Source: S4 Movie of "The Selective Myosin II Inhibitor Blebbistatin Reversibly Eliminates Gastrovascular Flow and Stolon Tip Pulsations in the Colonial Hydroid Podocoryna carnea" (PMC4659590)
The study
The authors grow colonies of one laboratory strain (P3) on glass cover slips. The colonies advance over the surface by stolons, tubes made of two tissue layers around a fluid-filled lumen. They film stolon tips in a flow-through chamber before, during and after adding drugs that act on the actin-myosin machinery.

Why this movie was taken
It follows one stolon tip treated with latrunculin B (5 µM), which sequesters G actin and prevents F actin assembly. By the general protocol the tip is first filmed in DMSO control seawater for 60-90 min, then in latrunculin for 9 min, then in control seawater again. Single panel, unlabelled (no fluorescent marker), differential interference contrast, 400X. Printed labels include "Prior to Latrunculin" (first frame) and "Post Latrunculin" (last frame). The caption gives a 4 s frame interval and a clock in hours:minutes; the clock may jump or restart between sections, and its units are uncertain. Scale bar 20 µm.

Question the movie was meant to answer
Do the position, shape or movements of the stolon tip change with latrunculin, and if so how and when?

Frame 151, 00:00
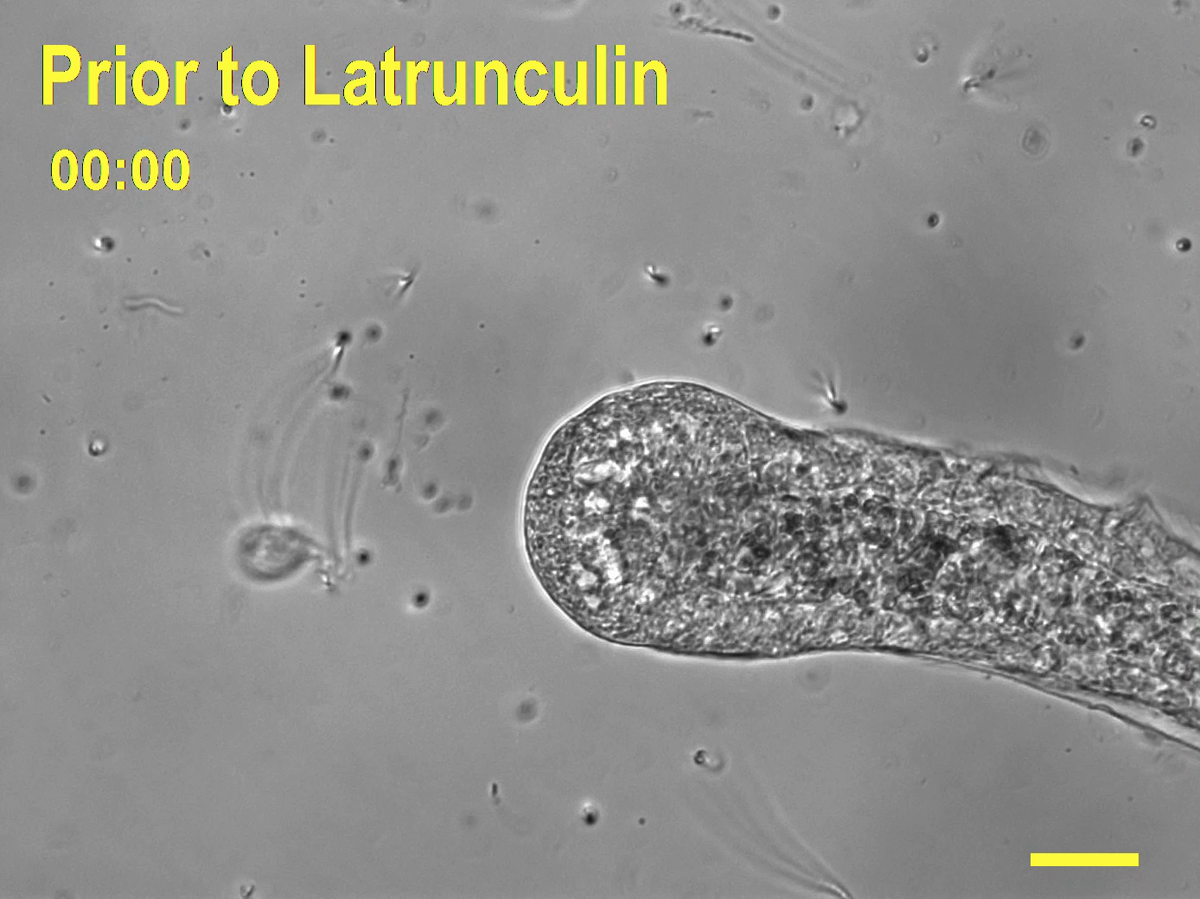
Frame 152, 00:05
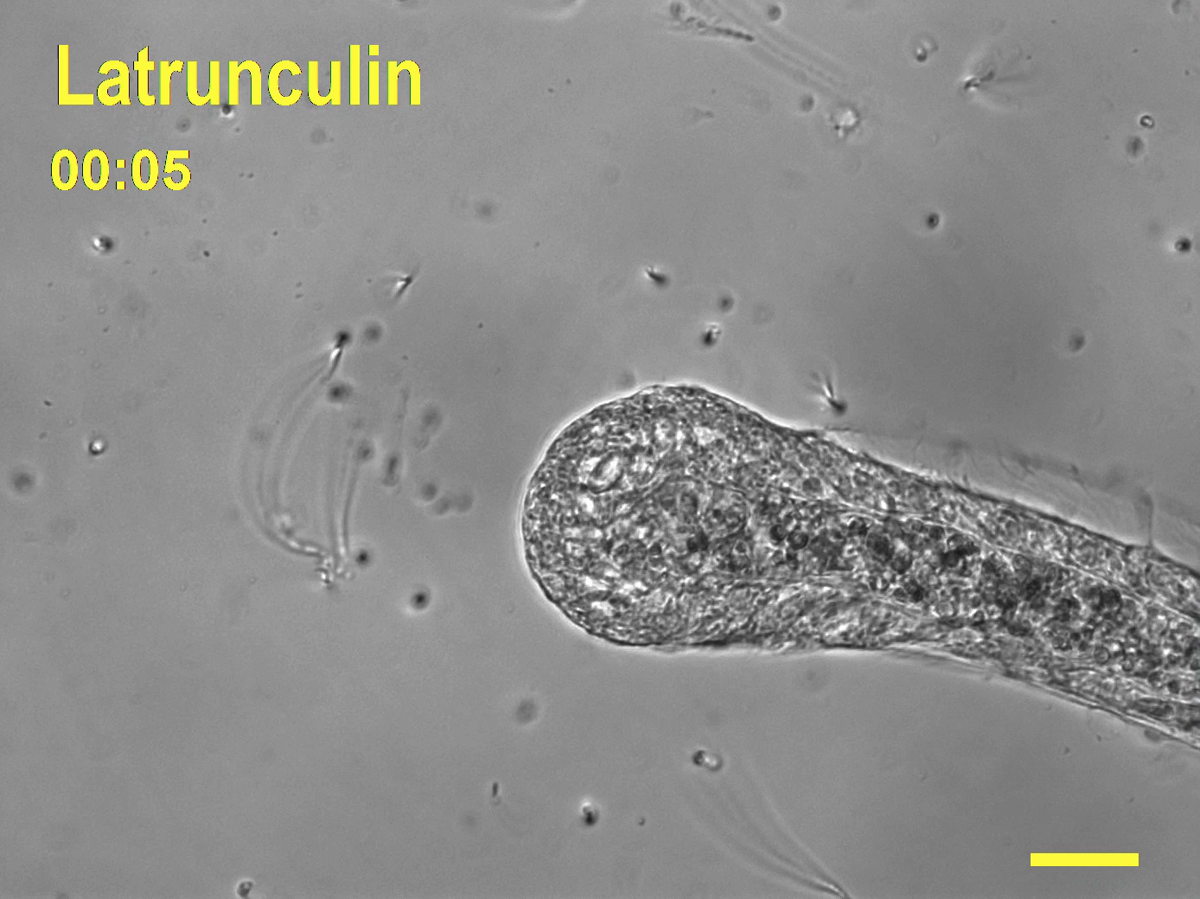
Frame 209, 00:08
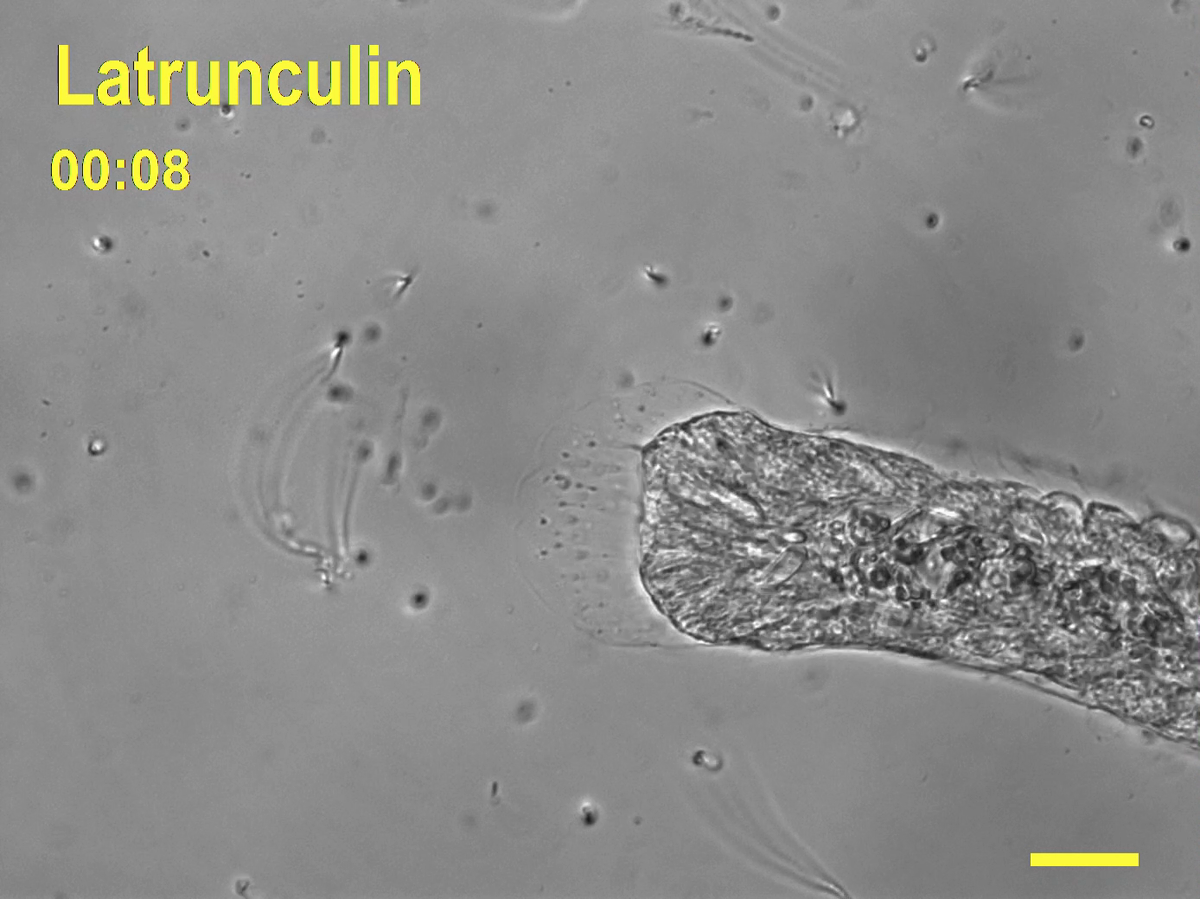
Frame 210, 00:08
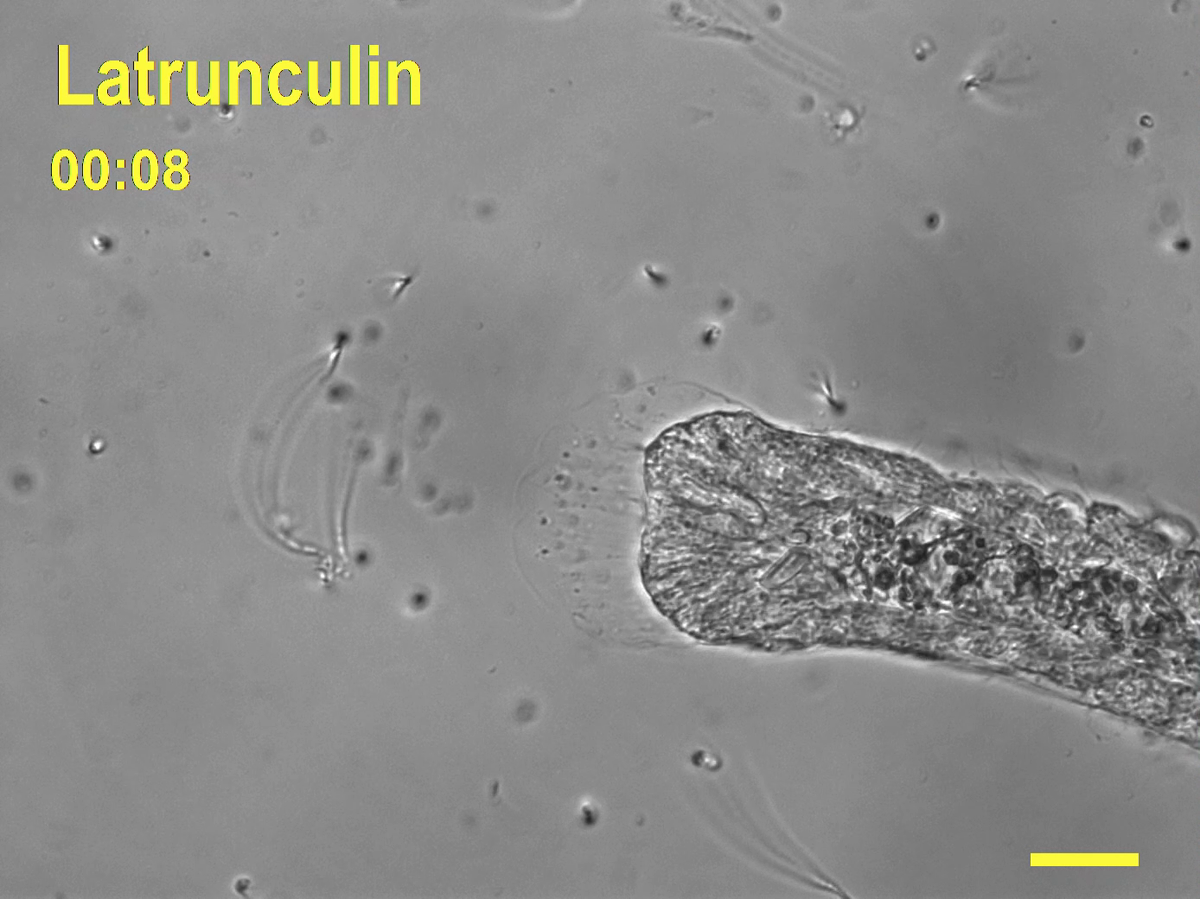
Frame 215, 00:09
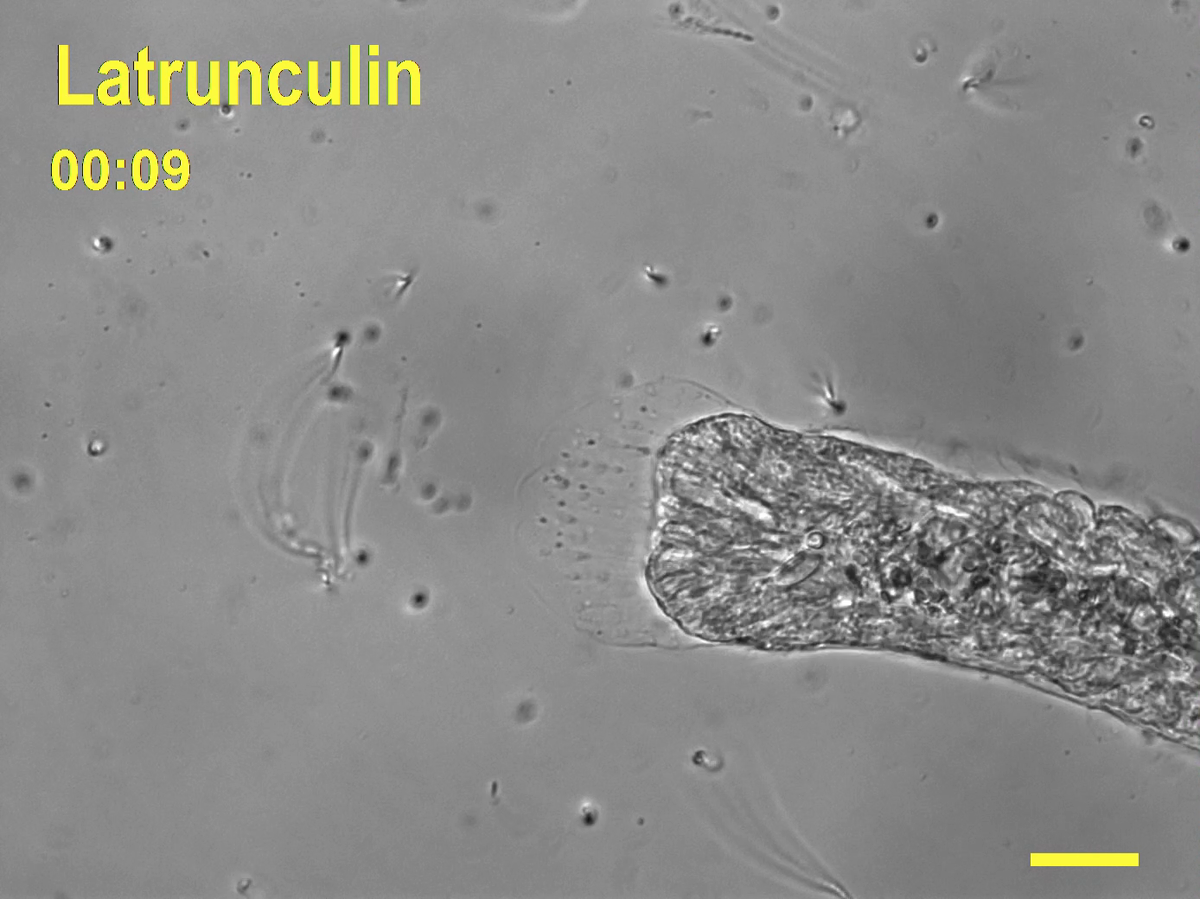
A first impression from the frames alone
The core and shaft retract before and further than the apex in latrunculin. Seen: the dark core slides back while the apex has moved much less, and the cells between are drawn into streaks converging on the core's end. The face follows later and the inner tissue keeps sliding after the face slows. Known: muscle fibres of the gastrodermis reach the tip in this species (PMC3743812). Inference: blocking new actin assembly may remove a resisting or anchoring actin population at the apex sooner than it removes contractile fibres behind it, so the drug exposes a pull normally held in balance. Elastic recoil or pressure loss could also do it.

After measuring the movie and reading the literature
Inner tissue retracts before the stolon's face
In the one film of a hydroid's growing stolon tip treated with an actin-blocking drug, the inner tissue slides backward ahead of the front face for about a minute and a half and ends nearly twice as far back; the cause is untested.

The main limits come first: there is one latrunculin movie, one tip and one retraction, and no actin, layer or force marker. The order of movement is seen; its cause is not tested.

A stolon tip is a cap of tall epidermal cells pressed against the glass around a granule-rich inner tube. The first reader saw the tube slide back ahead of the cap in latrunculin. Tracking confirms it. All 18 of 18 core patches were further back than the face at 0.67 and 1.6 min, and 12 of 12 still in view at the end. Near the tip the core had moved 45-57 px against 11 for the face at 0.67 min, and 111-124 against 35 at 1.6 min. It ended 45-53 µm back, cap cells 23-28 µm. The background is still and four paths retraced within 5 px. The lead is early: from 1.6 to 3.8 min the face moves as fast or faster, and both reach half their journey at about 2.5 min. The core's last 43-77 px, with the face stopped, probably fall in washout. The lower wall of the shaft ends little further back than the cap, so 'further' applies to the core and upper wall.

Is this a normal pulse made larger? Partly at best. Near the tip, drug-free inner tissue moves more than the face in 2 of 3 sections. In the one retraction that tracks adequately, tissue 100 px behind the face leads it, but tissue 200 px behind does not and at 250 px lags; overall lag there is zero. Deep core moves less than the face before drug, yet as far as the near core in latrunculin. The second-movie comparison is mixed and the third shows no clear cycle.

The best single reading, at 40%, is an inner pull that does not reverse, perhaps the axial muscle that an earlier paper proposes closes the lumen. Recoil after pressure loss, 30%, is not excluded: the lumen is already closed at the start. The reader's idea, 20%, is weakened for anchoring, because the face is last to move and leaves strands on the glass, but softening of the cap still fits. Blebbistatin shows no comparable slide in 2 of 2 movies; the two drugs were not combined.

The source paper plots tip length in another replicate, shows this tip in Fig 8, and tabulates lumen arrest before tip arrest in 3 of 3 replicates. It does not describe the inner slide. What remains new is the layer-by-layer order in one tip: modest, and awaiting repeats.

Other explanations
1) Reader's version: apical resisting or anchoring actin is lost sooner than contractile fibres (about 20%). Early loss of anchoring alone predicts that the face follows at once; instead it moves late and the gap to it grows by 76-89 px, which is against it. Softening of the cap would fit. Deciding test (F-actin by layer over time; latrunculin with a myosin inhibitor) cannot be run here.
2) Elastic recoil or pressure loss (about 30%). For: the core is dark and the lumen closed at fr 152 (core mean 102 against 111-134 before); lumen oscillations stopped at 1 min (Table 1); the whole shaft, upper wall included, slides. Against: in the first 40 s the near core moved 45-57 px and the deepest 17-20, not a uniform recoil; drug-free lumens also close without such a slide. Not excluded; needs a cut shaft or pressure control.
3) Flow of luminal granules (<5%): the core moves as a coherent texture and walls move 148-236 px.
4) Drift, focus or splice (<3%): still background, smooth motion; the splice precedes fr 152.
Remainder: other causes.

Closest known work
Nearest: PMC4659590 (source, opened): same movie; face retraction, strands, and lumen arrest before tip arrest. PMC3743812 (opened): axial gastrodermal fibres reach the tip, apical F-actin rings; proposes that axial contraction shortens the gastroderm and that maximal tip retraction coincides with an empty lumen; cites cytochalasin B stopping pulsations; no latrunculin or tracking. What is left as new: the measured order and amount of core against face displacement in latrunculin, in one tip. PMC5576072 (Hydra Lifeact bud; title and opening only): layer-specific actin markers, different question. Searches gave no closer case; older hydroid pulsation papers are cited but were not readable here.

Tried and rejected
First midline missed the core, redrawn. The edge detector in a check caught debris and strands; replaced by the texture-based face. Speed-lag analysis: 0 frames in pre 114-151, 1-3 in pre 75-110 (a distal extension), inconclusive elsewhere; the script ended in an error before the post section. 40-s windows (96 drug-free, 121 latrunculin, overlapping, so not independent): the drug-free maximum of 32 px comes from windows overlapping poor matches (0.29-0.5) at fr 49-52 and 110-115, so the comparison 42 against 32 px is only rough; later latrunculin windows fall inside or below the drug-free range (-10 px at fr 182). In fr 36-54 the core appeared to jump 17-28 px with no face retraction, at poor match, discarded. My first report called the normal pulse 'inside-first'; withdrawn, since 1 retraction and 1 depth support it. S2: inner/face range ratios 0.6-1.6 in three drug-free sections, mixed; S3: no clear cycle. Tissue area (132k to 108k px) not used because tissue leaves the field.

